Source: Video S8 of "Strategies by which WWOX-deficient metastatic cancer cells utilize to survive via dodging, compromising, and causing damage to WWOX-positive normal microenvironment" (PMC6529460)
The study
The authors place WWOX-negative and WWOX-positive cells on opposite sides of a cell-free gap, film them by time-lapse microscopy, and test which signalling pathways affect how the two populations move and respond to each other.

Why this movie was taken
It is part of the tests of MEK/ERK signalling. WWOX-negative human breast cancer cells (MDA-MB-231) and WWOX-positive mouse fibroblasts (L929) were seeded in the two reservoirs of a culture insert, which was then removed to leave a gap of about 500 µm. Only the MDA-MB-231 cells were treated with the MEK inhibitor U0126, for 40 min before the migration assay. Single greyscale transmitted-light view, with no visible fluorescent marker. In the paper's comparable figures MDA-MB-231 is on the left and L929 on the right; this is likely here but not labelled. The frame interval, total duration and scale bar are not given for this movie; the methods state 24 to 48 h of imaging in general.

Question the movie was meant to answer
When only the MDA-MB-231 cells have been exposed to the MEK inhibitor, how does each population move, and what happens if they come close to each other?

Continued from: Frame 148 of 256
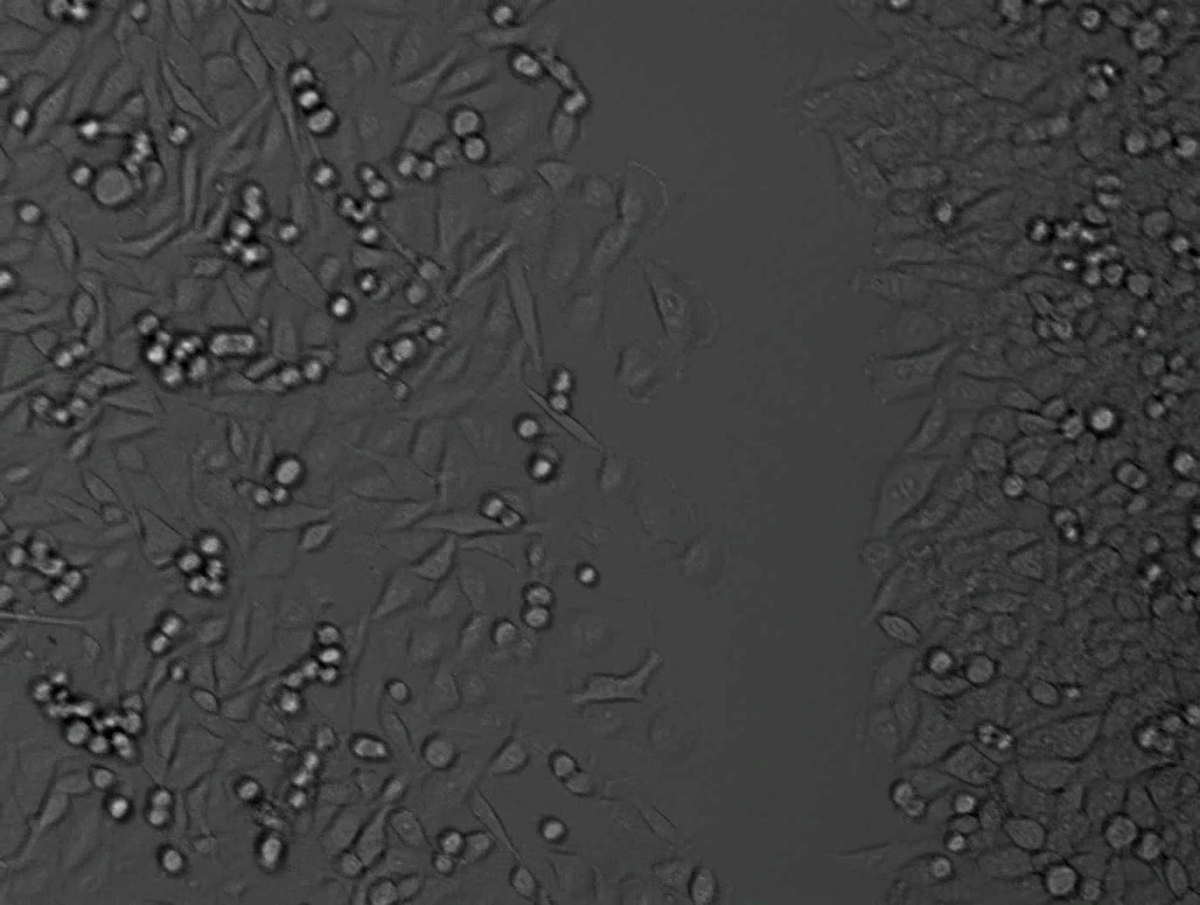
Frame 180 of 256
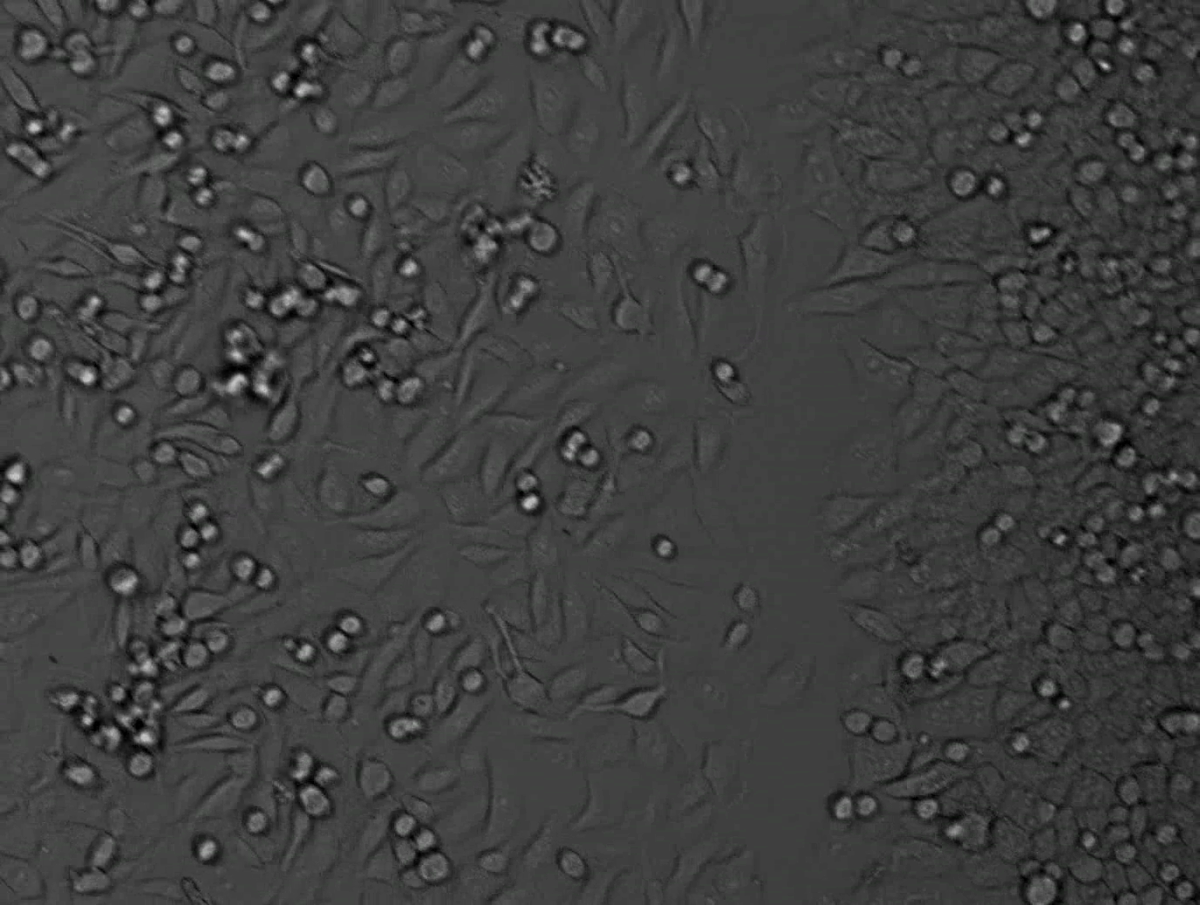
The left population, probably the treated MDA-MB-231, keeps advancing while its own leaders stop one by one to divide. The main leader withdraws its lamellipodium, becomes a large sphere and stays almost in place, then splits within one frame into three lobes. Three or four small round cells follow; one flattens and two stay round. No loose passenger lay on this sphere, so this is probably a multipolar division, as can follow extra centrosomes or doubled chromosome content. MDA-MB-231 cells often carry extra centrosomes (PMC12121739). Mitotic rounding dismantles most adhesions and raises cortical tension, so a dividing cell stops crawling. Nearby front cells, including one nearer the lower margin, round up and divide into two, while spread neighbours carry the edge forward.

The right sheet hardly changes its slow pace. Near the upper margin its cells stretch into long points aimed at the gap. One spread margin cell becomes a large sphere and divides clearly into three, two of which soon flatten, so multipolar division is not confined to the treated side. The remaining space shrinks by more than half, to about a cell length at its narrowest, without definite contact. Some left leaders there lie parallel to the front, possibly early turning, but no retreat is visible.

Farther back, the compact left cluster gathers more cells, then breaks apart. A nearby round cell abruptly becomes granular and ragged, probably blebbing during apoptosis.

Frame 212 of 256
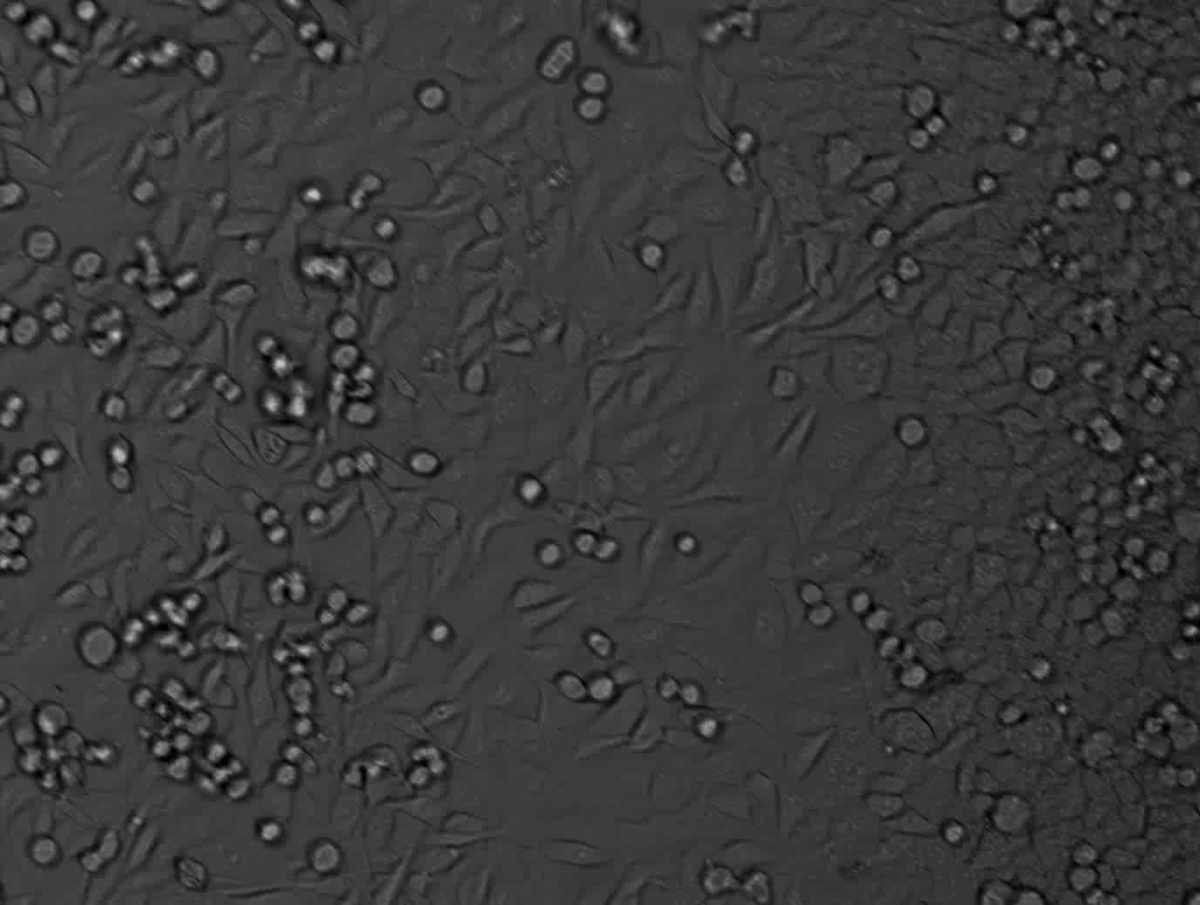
The two populations now meet. In the upper half, pointed cells from the right sheet, probably L929, extend obliquely across the remaining space until their tips lie against or between spindle-shaped left cells, probably the treated MDA-MB-231. Lower down, only narrow pockets of bare substrate remain.

In many cell types, contact inhibition of locomotion collapses the touching protrusion and rebuilds one facing away. Neither population draws back here, so the cells lying parallel to the front earlier have not led to a retreat. This may mean that the treated cells provoke little avoidance, but contact is recent and no untreated control is shown. Apposition also does not show that they form junctions, and cell identity at the seam is uncertain.

Division continues: a large round cell at the lower seam becomes two, and another in the left population probably does too. The ragged left cell fades to faint granular patches nearby, consistent with apoptotic fragmentation. Bead-like left clusters keep regrouping behind the front.

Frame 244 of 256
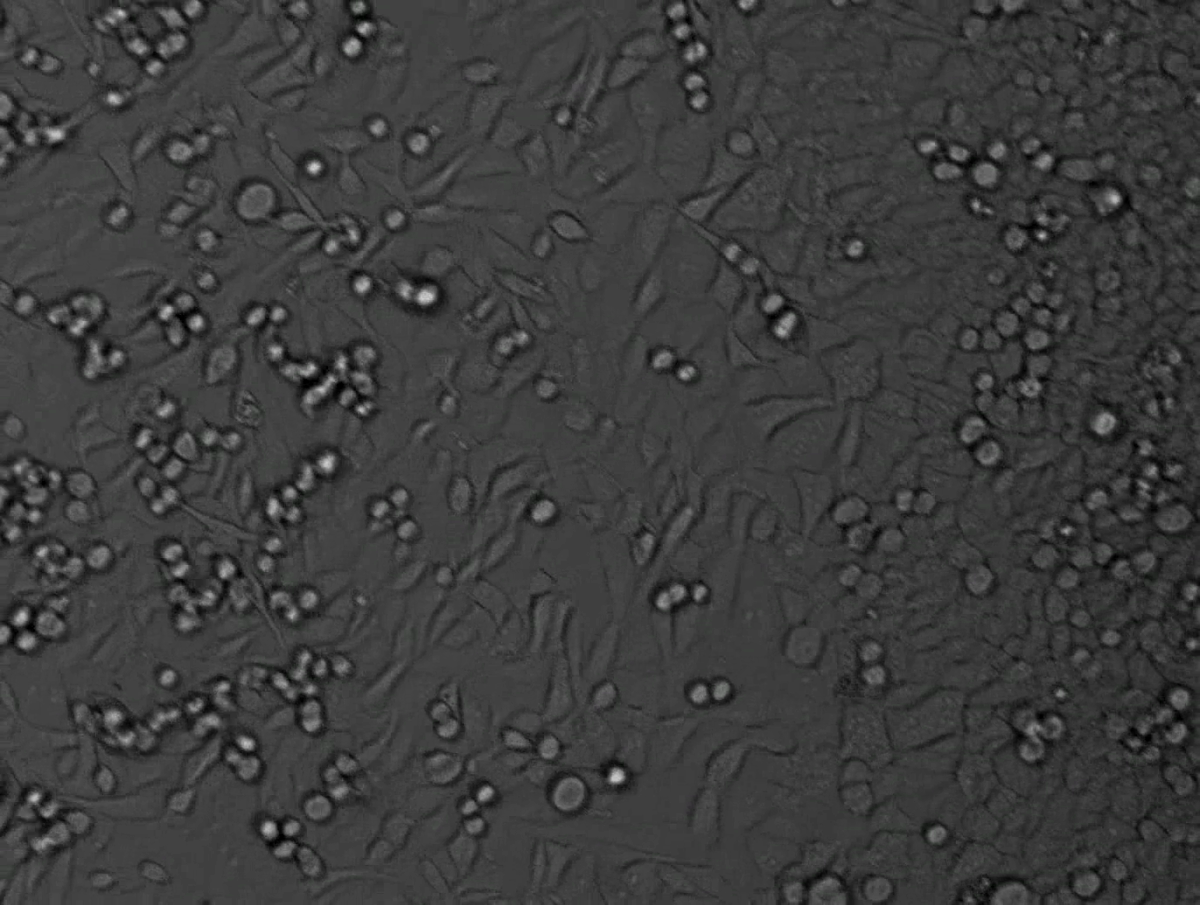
The two populations, probably treated MDA-MB-231 and L929, now close the remaining space and press into a shared, irregular seam. In the lower half, where bare pockets persisted, thin spread cells stretch and fan out until they lie beside cells of the opposite sheet. Neither population backs away after contact, and the gap does not reopen, which strengthens the case against strong repulsion here. Net advance slows, probably because free edge is used up, while spindle cells at the upper seam keep shifting and changing orientation. Without labels, I cannot tell real intermixing from close apposition.

Behind the left front, rounded cells string into a broken ring around a patch of flat cells, then split into clumps again, consistent with loose passengers carried by moving cells beneath. One spread cell there keeps a coarse, vacuole-like interior throughout yet does not fragment. Large spheres appear among the left cells, probably entering mitosis; one near the upper part stays round and undivided over the later frames.

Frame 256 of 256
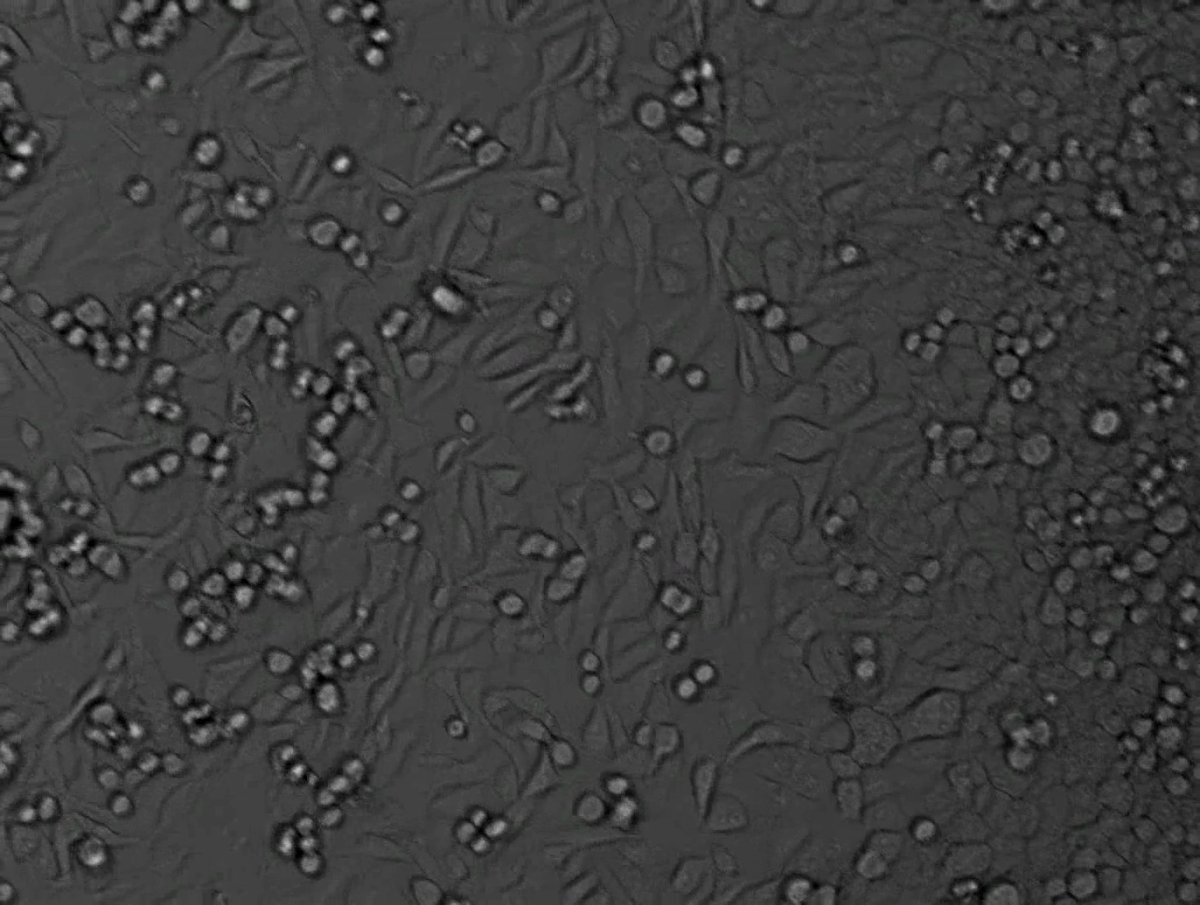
The two populations, probably treated MDA-MB-231 and L929, stay pressed together to the end. Spindle and broad cells at the seam keep changing shape, but neither side withdraws and no lasting gap reopens. With little free edge left, movement is mostly local rearrangement. Pretreated cells therefore migrated, met the other population and stayed, though the inhibitor's contribution needs an untreated comparison.

Division continues. The large left sphere that had stayed undivided splits within one frame into about four small lobes, and at least three round cells then stay tightly grouped. Its round neighbours were already visible beforehand and remain separate, so a multipolar division is likely here. Another sphere near the lower margin breaks into several lobes among loose passengers, and its daughter count stays uncertain. A sphere at the right sheet's edge becomes two cells, an ordinary division. Near the left side of the seam, a rounded cell turns lumpy and ragged, perhaps blebbing in apoptosis.

Behind the left front, a compact cluster unwinds into a chain and links with a neighbouring row, so these rounded cells remain mobile and only loosely attached.

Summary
Two populations, probably U0126-pretreated MDA-MB-231 (left) and L929 (right), migrate from opposite edges of a cell-free gap, close it and stay together. Frame numbers are the only times available. At frame 1 the left margin cells lie along the former insert wall. By frame 34 left leaders spread fan-shaped lamellipodia, where actin assembly and new adhesions probably pull the cells forward. Through frame 148 this population streams loosely and gains about three times the ground of the right cells, which creep forward as a dense, connected sheet. Division accompanies migration on both sides. Between frames 148 and 180 the main left leader rounds up and splits into at least three cells, and a right margin cell divides clearly into three. Right-hand cells extend long points, but their sheet does not speed up. The fronts first touch near frame 190, are broadly in contact by frame 212 and form an irregular seam by frame 244. Through frame 256 cells there rearrange; left cells still creep forward, more slowly, and neither population withdraws. Rounded left cells regroup throughout, and a few cells probably die.

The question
The movie answers partly. Both populations advance (frames 1, 66, 116, 180), and the left, probably treated, population covers roughly three times the right's distance overall. They then meet and remain apposed without lasting retreat (frames 212–256), so strong repulsion is not evident at this scale. Brief contact inhibition by single cells could be missed. In the study's labelled untreated movie (S3), a leading MDA-MB-231 cell reaches the L929 edge and then moves back, and later work from this field reports such retrograde migration (PMC8211909). The absence of retreat here therefore fits a loss of that response after MEK inhibition. It does not prove it: the untreated cells were sparser and filmed differently, there is no ERK readout or cell label, and the inhibitor may have worn off.

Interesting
First, several large spheres give rise to three or more cells: the left leader (frames 165–169), a right margin cell (155–156), a late left sphere (248) and possibly an early one (62). This looks like multipolar division, perhaps of polyploid cells or cells with extra centrosomes, which are common in MDA-MB-231 (PMC12121739). Confidence is high for the right cell and moderate for the left ones. Because both populations do it, U0126 is not the obvious cause. Fluorescent histone and tubulin, with and without drug, would test this.

Second, left leaders divide when the opposing sheet is only about 100 µm away or less, if the gap began at 500 µm. In related co-cultures WWOX-deficient cells were reported to divide at such distances (PMC8211909). Division also occurs elsewhere, so a link is a guess; mapping division rate against distance, with leaders facing empty substrate as control, would test it.

Third, rounded left cells form chains that regroup and travel with the sheet, and one rides on a dividing cell without stopping it (frames 110–124). They are probably loosely attached passengers, but their viability is unknown. Confocal stacks, a viability dye and replating would test this.

